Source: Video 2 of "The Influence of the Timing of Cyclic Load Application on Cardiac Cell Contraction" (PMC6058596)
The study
The authors culture neonatal rat heart muscle cells on a soft polyacrylamide gel bonded to an elastic silicone chamber. They pace the cells electrically at 1 Hz at 25°C, apply cyclic uniaxial stretch (4% strain, 1 Hz, trapezoid about 160 ms wide) at a set delay from the electrical pulse, and monitor beating.

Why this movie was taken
It records the substrate at an early time, after 1 minute of continuous cyclic stretch, with each stretch starting 60 ms after the electrical pulse. White dots are 0.2 µm dark red fluorescent beads embedded in the gel; the cell is not labelled in this channel, and its contraction is read from bead displacement. Single panel, spinning disc confocal, 40x objective. The clock runs from 0.00 to 2.97 s over 100 frames (about 0.03 s apart). The length of the scale bar is not known here.

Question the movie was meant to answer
How do the beads move over time under combined pacing and stretch at this early time, and what does that say about the timing of the cell's beating?

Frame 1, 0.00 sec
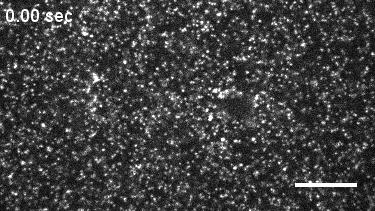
A neonatal rat heart muscle cell, unseen in this channel, sits on a soft gel whose embedded beads report how the surface is deformed. Normally, an electrical pulse depolarises the membrane and calcium enters through L-type channels, triggering a larger release from the sarcoplasmic reticulum. Calcium binding to troponin then lets myosin pull on actin, and the shortening sarcomeres draw the gel inward through the cell's adhesions. Relaxation follows as calcium is pumped back into the reticulum and extruded, and the elastic gel recoils. At 25°C these steps run slower than at body temperature.

Here the gel is also stretched 4% once per second, 60 ms after each pulse, probably while force is still rising. The experiment asks whether this mechanical input changes when the cell beats. Stretch should displace beads across the whole field along one axis, whereas contraction should pull nearby beads toward the cell.

At this instant the beads are compact points without smearing, so the gel is still or moving slowly during the exposure. The bead-poor patch right of centre, with bright clusters beside it, could mark gel deformed by the cell, or merely uneven embedding. One frame cannot separate rest from held contraction, and clock zero need not coincide with a pulse.

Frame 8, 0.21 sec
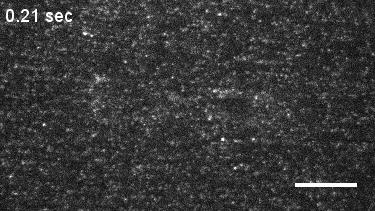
The cell rests until about 0.15 s, then begins to contract just before the external stretch arrives. Through 0.15 s the beads share only a very slight drift, as expected of unstretched gel under a relaxed cell; the bead-poor patch persists, so no active twitch produces it. At 0.18 s the bright cluster to the left and the gel around the patch shift toward each other by about 0.7% of their separation, while gel above and below stays put. That local, converging pattern is what a cell pulling through its adhesions should produce.

At 0.21 s beads across the whole field blur and dim, many into streaks along one axis, as expected of stretch. Beads still marking their pre-stretch places have closed in further, by about 1.7%, so shortening was already growing when motion began within this exposure.

If this is stretch onset, the pulse came near 0.15 s and force became visible within a few tens of milliseconds. The stretch therefore loads the cell early in the rise of its twitch.

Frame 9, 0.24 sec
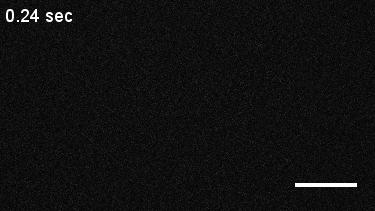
The stretch is most likely carrying the gel out of the thin confocal section, which hides the cell just as its twitch is developing. Every bead vanishes within one frame across the whole field; one cell pulling through its adhesions could not do this, although the gel around this cell had begun to converge in the two frames before. Stretching the silicone along one axis probably thins it and lowers the gel. The background haze drops as well, so interrupted illumination or a blanked frame remains possible.

If the stretch began near 0.2 s, the cell is now roughly 90 ms past its pulse. Crossbridges are already pulling, and the sarcomeres are being held longer while more attach, which in heart muscle generally raises force. The axis of the streaking matches the axis along which the cell was pulling, so the load acts roughly along the cell. If the roughly 160 ms trapezoid is responsible, beads should return around 0.36 s, and their positions then could show whether the cell is still contracted.

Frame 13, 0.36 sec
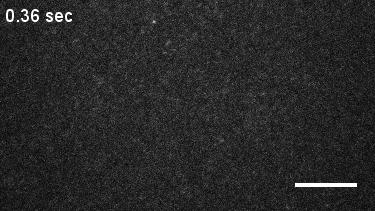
The external stretch is probably being released now, letting the cell return toward its original length about 210 ms after the inferred pulse. The gel stays out of view through 0.30 s, then diffuse bead fluorescence rises across the whole field at 0.33 s, and a few faint, partly smeared beads emerge by 0.36 s. This graded return, haze before points, fits a gel moving back toward the focal plane and makes the blanked frame I allowed earlier unlikely. The first haze comes about 120 ms after the first streaking, which suits the falling ramp of the imposed trapezoid, so its timing reports the device rather than the twitch.

The cell had started to shorten before the stretch, and at 25°C it is probably still activated, with calcium high and crossbridges attached. In isolated heart muscle, shortening during activation detaches crossbridges and loosens calcium from troponin, hastening relaxation; release of the stretch could do the same here. Too few beads are resolved yet to measure how far the cell is pulling inward.

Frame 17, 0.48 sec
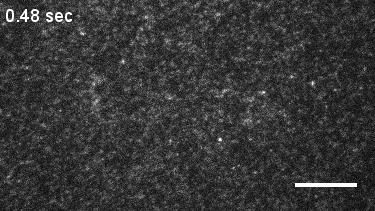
The cell is caught strongly contracted, and by 0.48 s it has started to relax. As the gel comes back into view, the left-hand cluster and the gel around the bead-poor patch lie closer together than at rest, by about 6% of their separation at 0.42 to 0.45 s and about 4% at 0.48 s. Both sides move toward a point between them, nearer the left-hand cluster, and the gel beside that point bulges outward, as expected when a spread cell shortens along its length. Gel far above and below barely moves, so neither the stretch nor a whole-field shift explains this.

Bead fluorescence recovers across the whole field from 0.39 s but is still incomplete at 0.48 s, so the gel also continues settling in depth. The bead below centre holds its place because it lies outside the main line of pull.

About 270 to 300 ms after the inferred pulse, force is therefore near its plateau, with crossbridges still cycling. The decline after 0.45 s probably marks the time when falling calcium lets them detach. The peak itself may have been hidden.

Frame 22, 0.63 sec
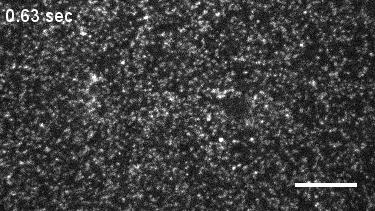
The cell relaxes and the gel recoils to its resting shape. The inward displacement of the left-hand cluster and of the gel around the bead-poor patch falls to about 2% of their separation at 0.51 s and 1% at 0.54 s, and is within error of rest by 0.57 to 0.60 s. Half of the relaxation is reached near 0.49 s, roughly 340 ms after the inferred pulse. Bead signal dips slightly at 0.51 s and becomes fairly sharp only from 0.60 s, but the recoil continues while focus hardly changes, so it is the cell lengthening and not defocus.

This outward recoil is what calcium removal should produce: as the reticulum and the surface exchanger clear calcium, crossbridges detach and the elastic gel pulls the cell back. Beads then hold position from 0.60 to 0.63 s, with no further lengthening.

The twitch therefore spans roughly 0.18 to 0.57 s, a little under 0.4 s. Its start and its relaxation can both be dated in this cycle, while most of its rise and perhaps its peak were hidden by the stretch.

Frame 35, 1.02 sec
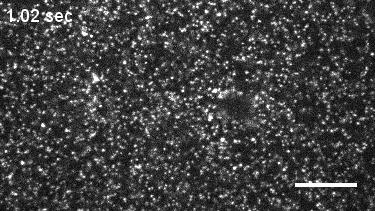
The cell rests in diastole, with calcium probably low and few crossbridges attached. The distance between the left-hand cluster and the bead-poor patch stays at its resting value throughout this interval, to within a small fraction of the preceding twitch. No second contraction follows the paced one.

The gel is meanwhile finishing its recovery from the stretch. Beads sharpen across the field until about 0.8 s and creep together along one direction until about 0.95 s, then hold. Because beads around the patch move the same way and by the same amount as distant ones, this creep reads as viscoelastic settling of gel and chamber, not as the cell relengthening.

Full return to the resting spacing shows that the cell carries no slowly decaying active tension from this beat. A steady resting tension would leave no trace in these displacements and remains possible. By 1.02 s the patch and its rim look as they did earlier in the interval, so there is no early pull ahead of the pulse expected near 1.14 s.

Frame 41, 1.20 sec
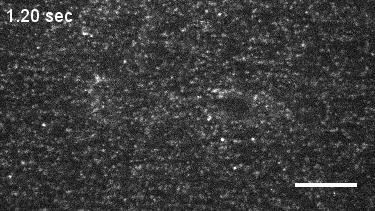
The cell begins its second paced beat one frame before the chamber stretches it again. Beads hold their places from 1.02 through 1.14 s. At 1.17 s the left-hand cluster and the gel around the bead-poor patch move toward each other by about 0.9% of their separation, in the same converging pattern as at 0.18 s and with distant gel still. By 1.20 s beads dim and streak along one axis across the whole field, while those still marking their pre-stretch positions have closed in by about 1.9%.

Contraction and stretch thus recur together after about one second, confirming the 1 Hz mechanical cycle and showing that the cell beats once in step with it. If the 60 ms delay holds, the pulse came near 1.14 s, so visible shortening follows within a few tens of milliseconds: calcium entry, release from the reticulum and the first crossbridges are all under way by 1.17 s. The stretch then lengthens sarcomeres whose force is already rising, and its motion hides the rest of the rise.

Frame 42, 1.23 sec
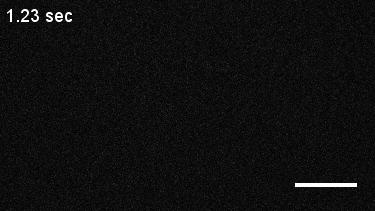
The stretch has again carried the gel out of the confocal section, while the cell, about 90 ms past its inferred pulse, is building the force that became visible just before. Bead signal falls to background across the whole field within one frame. The same step, from streaking to loss, occurred at 0.21 to 0.24 s, so it is locked to the mechanical cycle to within about a frame; that argues against a chance blanked frame and against a cell-driven displacement.

Stretch can open mechanosensitive channels that depolarise heart cells. This early after a paced action potential, though, the membrane is probably still refractory, so the stretch would more likely modify the ongoing twitch than start another. The first cycle agrees: after its single twitch no second contraction appeared before the next stretch. The hidden window covers most of the rise of the twitch and perhaps its peak, but not its start or its relaxation.

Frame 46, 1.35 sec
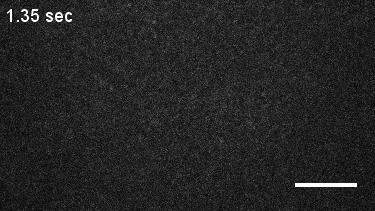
The stretch is probably being released again, about 210 ms after the inferred pulse, while the cell is probably still near the height of its calcium-driven contraction. Bead signal stays at background through 1.29 s, then diffuse fluorescence rises across the whole field at 1.32 and 1.35 s, with only a few faint, smeared points. The first cycle recovered in the same order at 0.33 to 0.36 s, so the gel's return toward focus also follows the 1 Hz device.

The cell therefore receives loading and unloading at nearly the same phase of each beat, assuming it follows the pacing. Repeated over a minute, such input could begin to adjust calcium handling or the timing of force, but two cycles cannot show adaptation. The haze has no local pattern around the expected site of the cell, so it reveals neither an inward pull nor relaxation.

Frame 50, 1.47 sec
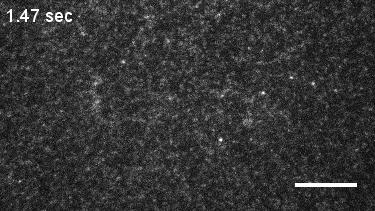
The cell is again seen strongly contracted as the gel settles back toward focus, and it has begun to relax by 1.47 s. Bead signal rises across the whole field from 1.41 s. By 1.44 s the left-hand cluster and the gel around the bead-poor patch are drawn together by about 6% of their separation, and by 1.47 s by about 4%. The displacements converge on the same point between them as in the first cycle, while gel far above and below hardly moves, so this is the cell shortening along its axis.

The bead below centre keeps its place, as it did before, because it lies away from the main line of pull. A few beads that appear at 1.41 s and are gone by 1.44 s more likely pass through the section in depth.

The amplitude and phase repeat those of the first beat, about 300 to 330 ms after the inferred pulse. Calcium is probably falling by now, and crossbridges are starting to detach.

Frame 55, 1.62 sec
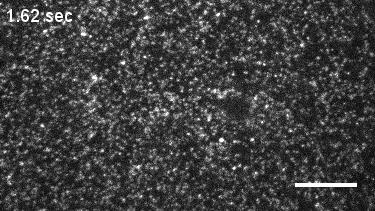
The cell completes its second relaxation while the gel is still regaining focus. The inward displacement of the left-hand cluster and of the gel around the bead-poor patch falls to about 2% of their separation at 1.50 s and under 1% at 1.53 s, and is close to its resting value by 1.56 to 1.59 s. Half of the relaxation is reached near 1.48 s, about 340 ms after the inferred pulse and one second after the same point in the first beat.

Bead signal stays low through 1.53 s, then climbs across the whole field to nearly sharp points by 1.62 s. Most of the recoil therefore occurs before focus improves, so the outward movement is not produced by the change in depth. Several beads sharp in the dim field fade or blur as the rest sharpen, which does reflect the gel moving in depth.

Calcium uptake into the reticulum, with exchange across the surface membrane, is probably switching off the thin filaments, and the stretched gel and titin restore the cell's length. The bead below centre again stays put.

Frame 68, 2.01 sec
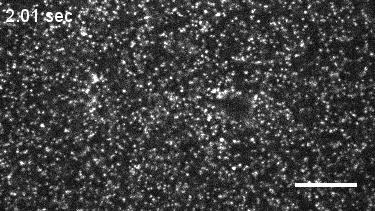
The cell stays at its resting length through this diastole, about 500 to 870 ms after its inferred pulse, with most calcium probably back in the reticulum. The spacing between the left-hand cluster and the bead-poor patch does not change beyond small fluctuations, far below the twitch just completed, so there is neither residual relaxation nor an extra beat. Beads sharpen across most of the field until about 1.80 s and then hold their places through 2.01 s. Unlike the first cycle, the gel shows hardly any sideways creep this time.

The gel between the left-hand cluster and the bead-poor patch behaves differently: it is about as sharp as its surroundings at 1.62 s but gains less as they come into focus. This strip includes the point toward which the cell pulls, so it may lie at a slightly different depth because the cell's resting tension holds it there, though uneven gel is equally possible.

The patch and its rim look unchanged at 2.01 s, with no early pull before the pulse expected near 2.13 s.

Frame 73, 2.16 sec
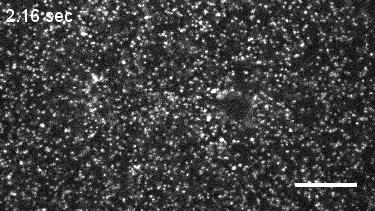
The cell starts its third paced beat at the end of this interval. Through 2.13 s the left-hand cluster, the gel around the bead-poor patch and the beads between them keep their places, so late diastole passes without a spontaneous beat. At 2.16 s the cluster and the patch move toward each other by about 0.7% of their separation, with distant gel still. This is the same small converging step as at 0.18 and 1.17 s, and the stretch has not yet arrived.

If the pulse again came near 2.13 s, sodium channels have just depolarised the membrane, calcium release has begun and the first crossbridges are pulling within a few tens of milliseconds. The pulse is inferred from the expected stretch near 2.19 s, so this delay is uncertain by about a frame.

Three onsets about 0.99 s apart show that the cell beats at the rate of the pacing and stretch. Because the same phase recurs each time and shortening starts before the gel is stretched, electrical excitation rather than the stretch in the same cycle most likely triggers the beat.

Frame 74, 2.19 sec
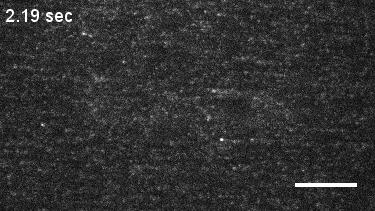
The chamber delivers its third stretch to a cell that is already shortening. Across the whole field beads dim and smear along one axis, while a few bright ones, including the bead below centre, still mark their pre-stretch positions. In the part of the exposure before the motion, the left-hand cluster and the gel around the bead-poor patch have closed in by about 1.5% of their separation, twice the step seen at 2.16 s, so the twitch is still growing.

The onsets of stretch at 0.21, 1.20 and 2.19 s are evenly spaced, and the onset of shortening precedes each by about one frame. Load and beat therefore keep a fixed phase. The smearing runs along the same axis as the cell's pull, so the stretch acts roughly along its sarcomeres. Lengthening them while calcium rises and crossbridges form could raise the coming force.

I inferred the pulse from the stretch itself, so this agreement cannot independently confirm the 60 ms delay. The stretch again hides the rest of the rise.

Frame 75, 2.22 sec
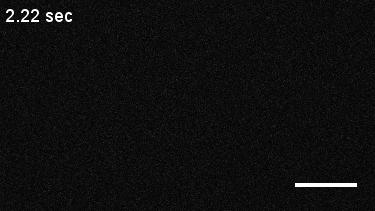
The third stretch has carried the gel out of the confocal section, and the cell, probably about 90 ms past its pulse, is being held longer as its twitch builds. Bead signal drops to background across the whole field within one frame of the first streaking, as at 0.24 and 1.23 s. Three such losses at the same phase tie the event to the device, and with no beads in view they say nothing about the cell's own pull.

The cell had been shortening along the stretch axis, so it probably takes up much of the imposed strain. If it follows the gel fully, 4% would lengthen a sarcomere of about 2 µm by less than 0.1 µm. In heart muscle even small lengthening strains titin and makes the filaments more sensitive to calcium, so this twitch could be strengthened. Force onset is already dated to about one frame before the stretch; what the movie lacks is the course of the rise and the time of the peak.

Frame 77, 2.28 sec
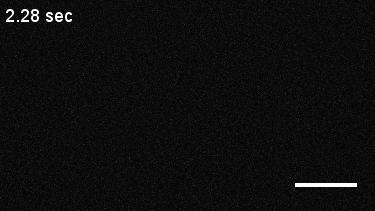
The gel probably remains stretched and out of the confocal section, while the cell, now about 150 ms past its inferred pulse, is developing force against the substrate. No beads or diffuse bead fluorescence return through 2.28 s, and the same blank phase lasted to about 0.30 and 1.29 s in the earlier cycles. The gel's absence is therefore still paced by the device.

The cell shortened visibly before the stretch in this cycle, as in the two before, so calcium is probably at or just past its peak and crossbridges are cycling while the sarcomeres are held longer. The soft gel would let them shorten somewhat, so they would work against an elastic load rather than at fixed length. How far the twitch has risen cannot be timed here, because no beads are in view.

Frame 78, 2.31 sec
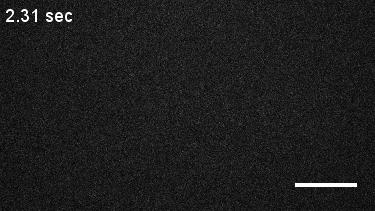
The stretch is probably starting to come off, so the cell, about 180 ms after its inferred pulse, begins to lose the added length while its crossbridges are probably still engaged. Faint diffuse fluorescence returns across the whole field at 2.31 s without any resolved beads, as expected if the gel is moving back toward the confocal section but has not reached it. The haze has no local pattern near the expected site of the cell, so it points to the chamber rather than a pull or recoil.

This first haze comes about 120 ms after the first streaking, as it did at 0.33 and 1.32 s. That suits the falling ramp of a trapezoid about 160 ms wide, with release under way before the stretch has fully ended. If the cell is near peak force at 25°C, its sarcomeres would now be unloaded during activation in every cycle, but whether this hastens its relaxation cannot be read here.

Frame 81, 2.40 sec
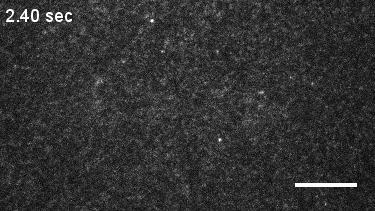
The cell is strongly contracted for the third time as the gel comes back into view, about 270 ms past its inferred pulse. Diffuse bead fluorescence rises steadily from 2.34 to 2.40 s, and at 2.40 s enough beads are resolved to show the left-hand cluster and the gel around the bead-poor patch drawn together by nearly 6% of their resting separation. The same amount was present at the same phase of the two earlier beats, so the cell's contraction is regular in both size and timing.

The bead below centre and one near the field's upper edge hold their places from 2.37 to 2.40 s; both lie off the main line of pull, so their stillness does not mean the cell is idle. The gel is still out of focus and settling in depth, which belongs to the device.

Force is probably near or just past its peak, with crossbridges still cycling. Neonatal cells, with an immature reticulum, rely more on sodium-calcium exchange to remove calcium, which at 25°C probably prolongs relaxation beyond this point.

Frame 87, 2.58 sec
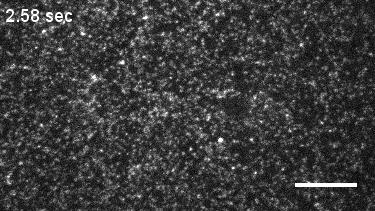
The cell goes through its third relaxation, and the gel recoils outward. The inward displacement of the left-hand cluster and of the gel around the bead-poor patch is still about 5% of their separation at 2.43 s, then falls to about 3.5% at 2.46 s, 2% at 2.49 s and 1% at 2.52 s, and is within error of rest by 2.55 to 2.58 s. Half of the relaxation is reached near 2.47 s, again about 340 ms after the inferred pulse. The cluster's drift away from the bead-poor patch is therefore true recoil; gel on the far side of the point of convergence moves the opposite way, as relengthening requires.

Bead signal softens at 2.49 s, then climbs to moderately sharp points by 2.58 s, with focus still incomplete. Much of the recoil takes place while focus hardly changes. The bead below centre holds its place throughout, outside the line of pull.

The fall probably follows calcium clearance through the reticulum and sodium-calcium exchange. Its timing repeats to within about a frame across the three beats, so the cell is not visibly adapting within these three seconds.

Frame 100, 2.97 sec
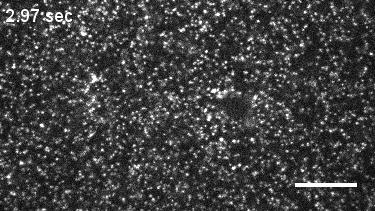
The cell rests through its third diastole, about 480 to 840 ms after its inferred pulse, with calcium probably low and few crossbridges attached. The spacing between the left-hand cluster and the bead-poor patch stays at its resting value, so relaxation is complete and no extra beat follows. The whole field creeps slightly in one direction from 2.70 s, as in the first cycle, which is gel settling.

Both clusters are crisp at 2.64 s, fade at 2.67 to 2.70 s while the gel between them sharpens, and recover by about 2.82 s. The gel under the cell thus is not level: the middle, where the pull converges, and the clusters pass through focus at different moments. Resting tension could dimple the gel in this way, although uneven gel would do the same.

Across three cycles the cell beats once per stretch. Shortening starts about one frame before the stretch, is still near 6% at about 0.24 s after stretch onset and is half relaxed near 0.28 s. Only the rise, and perhaps the peak, is hidden.

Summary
A paced heart cell depolarises, releases calcium, shortens its sarcomeres and pulls the gel through its adhesions; calcium removal then lets the gel recoil. Here the cell does this once in each of three cycles. At 0.18, 1.17 and 2.16 s, about one frame before each stretch, the left-hand bead cluster and the gel around the bead-poor patch begin to move toward each other. The chamber then stretches the gel at 0.21, 1.20 and 2.19 s; beads streak along the same axis and within a frame are lost, probably because the gel leaves the confocal section. Haze returns about 120 ms after each onset. When beads can be followed again, near 0.42 to 0.45, 1.44 and 2.40 s, the gel is drawn in by nearly 6% of the distance between cluster and patch. It recoils to half by about 0.49, 1.48 and 2.47 s and is back at rest by roughly 0.57, 1.56 and 2.55 s. Diastole is quiet, apart from a slow creep of the whole gel in the first and third cycles.

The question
The beads carry two motions. One is a regular, whole-field stretch and loss of focus set by the device. The other is a local pull toward a point between the cluster and the patch, strong along the stretch axis and nearly absent far above and below: the cell's beat. It repeats about every 0.99 s, begins just before the stretch, lasts a little under 0.4 s and keeps the same phase in all three cycles. After one minute of stretch the cell therefore still beats in step with pacing, and the stretch falls early in the rise of force. Because shortening starts before the gel moves, the stretch in the same cycle does not trigger it. The pulse is not displayed, and most of the rise and perhaps the peak are hidden. This movie alone cannot show a change in timing, but the recording at 20 minutes, of what appears to be the same field, shows an additional inward pull roughly midway between stretches that is absent here, so the pattern of beating probably changes later.

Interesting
First, shortening becomes visible about 30 ms before the stretch, and the sarcomeres are then lengthened during activation and released before the twitch ends. This could alter force through length-dependent activation or shortening deactivation. I am confident of the order and weakly confident of any effect. Measuring calcium and force with the stretch on and off in the same cell would test it.

Second, near 2.67 to 2.70 s both bead clusters fade while the gel between them sharpens. The gel along the line of pull is therefore not level, perhaps dimpled by resting tension, although uneven gel is equally plausible. Detaching the cell with trypsin and imaging the gel in depth would distinguish these.

Third, no extra beat appears in diastole in any of the three cycles; anything larger than about a tenth of the twitch would have been seen. Stretch this soon after pacing may fall within the refractory period and so trigger nothing at first. Theory and experiment on heart cells driven by a mechanical probe describe spontaneous, entrained and mixed beating (PMC5797104), so longer stretching might move the cell between them. Sweeping the delay while recording voltage and calcium would test this.

